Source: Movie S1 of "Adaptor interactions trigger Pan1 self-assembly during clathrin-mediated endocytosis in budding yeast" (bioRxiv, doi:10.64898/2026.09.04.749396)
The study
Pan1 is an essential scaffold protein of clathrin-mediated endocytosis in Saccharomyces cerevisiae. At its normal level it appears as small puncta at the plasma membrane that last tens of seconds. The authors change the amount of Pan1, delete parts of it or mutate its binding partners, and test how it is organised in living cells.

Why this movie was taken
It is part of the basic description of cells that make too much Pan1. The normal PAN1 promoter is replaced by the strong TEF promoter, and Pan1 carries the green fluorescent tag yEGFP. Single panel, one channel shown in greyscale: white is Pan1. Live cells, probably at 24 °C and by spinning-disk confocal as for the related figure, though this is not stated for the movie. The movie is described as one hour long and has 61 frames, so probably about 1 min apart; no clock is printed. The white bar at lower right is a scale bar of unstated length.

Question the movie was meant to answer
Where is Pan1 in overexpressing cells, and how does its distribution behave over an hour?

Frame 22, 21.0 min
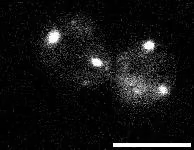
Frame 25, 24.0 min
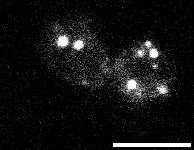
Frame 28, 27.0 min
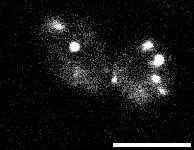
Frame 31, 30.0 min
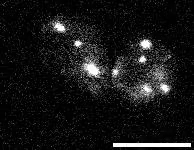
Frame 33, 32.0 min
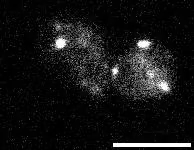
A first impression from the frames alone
The largest Pan1 body in a cell is repeatedly the one lost, while smaller bodies nearby survive. Seen: the right-hand cell's dominant lower body shrinks to a remnant over 15-20 min while the smaller upper body persists and enlarges. The left cell's largest body at 30 min is gone at 31 min while smaller ones remain. The larger outer-end body at 39 min is lost by 40 min beside a smaller compact survivor. The right-hand cell's largest body at 46 min is gone at 48 min while small edge and junction bodies stay. Established: passive Ostwald ripening should shrink the small bodies and feed the large ones. Inference: some bodies may become unstable once large or old, for example if they accumulate Prk1/Ark1 or trigger Arp2/3 actin assembly, which would be a size- or age-gated negative feedback. The opposite also occurs: at 11-14 min the smaller neighbour is lost. The rule is therefore not universal, and selection bias is possible because loss of a large body is easier to notice. Some losses could be bodies leaving focus.

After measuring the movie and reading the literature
Big Pan1 droplets vanish no more often
In one movie of two yeast cells, large clumps of the protein Pan1 sometimes vanish within a minute or two, but counting every clump gives no sign that the largest go first: it was the one lost in 6 of 17 cases, against about 5 expected by chance.

Full-volume imaging and an actin or kinase channel, which the claim needs, are not available; the size and age tests could be run and do not support it. Everything below is from two cells in one movie.

Yeast making too much Pan1 collect it into bright bodies. The reader saw large bodies vanish while smaller neighbours stayed, and suggested that bodies become unstable once large or old.

Of the four named episodes, one is clearly as described. The lower body of the right-hand cell shrinks almost away by frame 24, then regrows more than once: dimmed, not lost. The left cell's body at frame 31 exists for one frame. The outer body at frame 40 is largest by area but not by light, and a body is back within two frames. The fourth is abrupt: at frames 46-47 an interior body joins an edge body present since frame 6, and by frame 49 both are gone. The cell's total signal holds while its haze rises, which fits dispersal, but haze was nearly as high at frames 45-46, and one plane with clipped pixels cannot settle it.

I then counted all bodies. The largest was the one lost in 6 of 17 informative intervals, against 5.3 by chance. Lost bodies are no larger than others in the same frames (17 losses in 319 body-minutes, P=0.69), in either cell. One result leans the other way: with a 12-pixel gate the top size bin loses 5 of 84 against 1 of 91 in the bin below. With 17 losses a modest size effect cannot be excluded. Age goes against the idea: none of 48 body-minutes at 16 minutes or older ended in loss, and most losses are of newly seen bodies, many perhaps passing through focus. Appearances are as frequent as losses. In Movie S3, a different strain, the brightest spots are lost least.

Lost bodies lie deeper in the cell overall, but this was post hoc and holds in the right cell (5 losses), not the left (12 losses).

The paper already reports fusion and fission, and Abp1 arriving with or just before fission or dissolution; Fig 3C shows one large body doing so. Figs 4, S1 and S3 give stills, intensities and numbers, not loss rates. Ede1 condensates behave likewise. Actin-driven break-up may cause some losses; it is untested here.

Conclusion: some large bodies do vanish; the rule "largest is lost first" is not supported. Selection of conspicuous events, movement in depth and already reported fission or dissolution are enough.

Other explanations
(a) Actin-driven break-up, not gated by size: about 50% likely to contribute to some losses. For: the paper reports Abp1 arriving with or just before fission or dissolution, and Fig 3C shows a large body turning Abp1-positive and then breaking into smaller ones. Untested here: no actin channel.
(b) Size- or age-gated instability (the reader's idea): about 5%. Against: flat loss with size, loss falling with age, Ark1 only partly enriched. For: f47-49, the 12 px top bin (5/84), Fig 3C. Untested: Prk1, Ark1.
(c) Movement in z: about 50% likely to explain several losses. For: one-frame bodies at f15, f17 and f31, haze before and after, gains equal to losses, young bodies lost most. Against: conserved total and raised haze at f48-49.
(d) Passive Ostwald ripening: about 10%. For: small bodies lost more with ordinary linking. Against: that is threshold-biased, and the lower body regrows after nearly vanishing.
(e) Bleaching or global drift: under 3%. Mean signal rises over the hour; losses are local.

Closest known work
Nearest: PMC9064294 (opened, passages). Excess Ede1 in yeast makes condensates followed up to 1 h that fuse and split; Abp1 arrives transiently and was present at every apparent fission. Same behaviour and lab, different scaffold; no size rule in the passages read. With this and the source paper, nothing established is left as new; only the unproven position trend.
PMC9477739 (opened, passages): C. elegans condensates with N-WASP and Arp2/3 grow and then dissolve, which limits size. Nearest to the reader's mechanism; different organism, about 10 s lifetimes, trigger set by composition.
PMC13086578 (opened, passages): kinase KEY1 dissolves pyrenoid condensates and sets their size. Kinase feedback shown there, not here.
PMC5559269 (opened, passages): switch-like actin onset at a WASP/WIP threshold at yeast endocytic sites; not tested in condensates.
PMC13643503 (not opened, abstract opening only): reverse Ostwald ripening in transcription condensates.

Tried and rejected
Ordinary linking, five settings: small bodies lost more; rejected as the fair test because of threshold bias. Half-peak criterion at 8 and 12 px, with 0 or 20 px minimum size: the largest not lost significantly more in any (6 of 17, 6 of 13, 2 of 10, 2 of 7). Time reversal as control. Intensity alone rejected as size because of clipping. Bright-area change against haze change: correlation -0.61 and -0.56, but the haze mask depends on the spots, so not used as proof of exchange. Age gating: opposite result at both linking gates. Position as a general rule: not significant in the left cell. Some strict losses are movement: at f23 both left-cell bodies vanish and two reappear about 20 px away at f24.

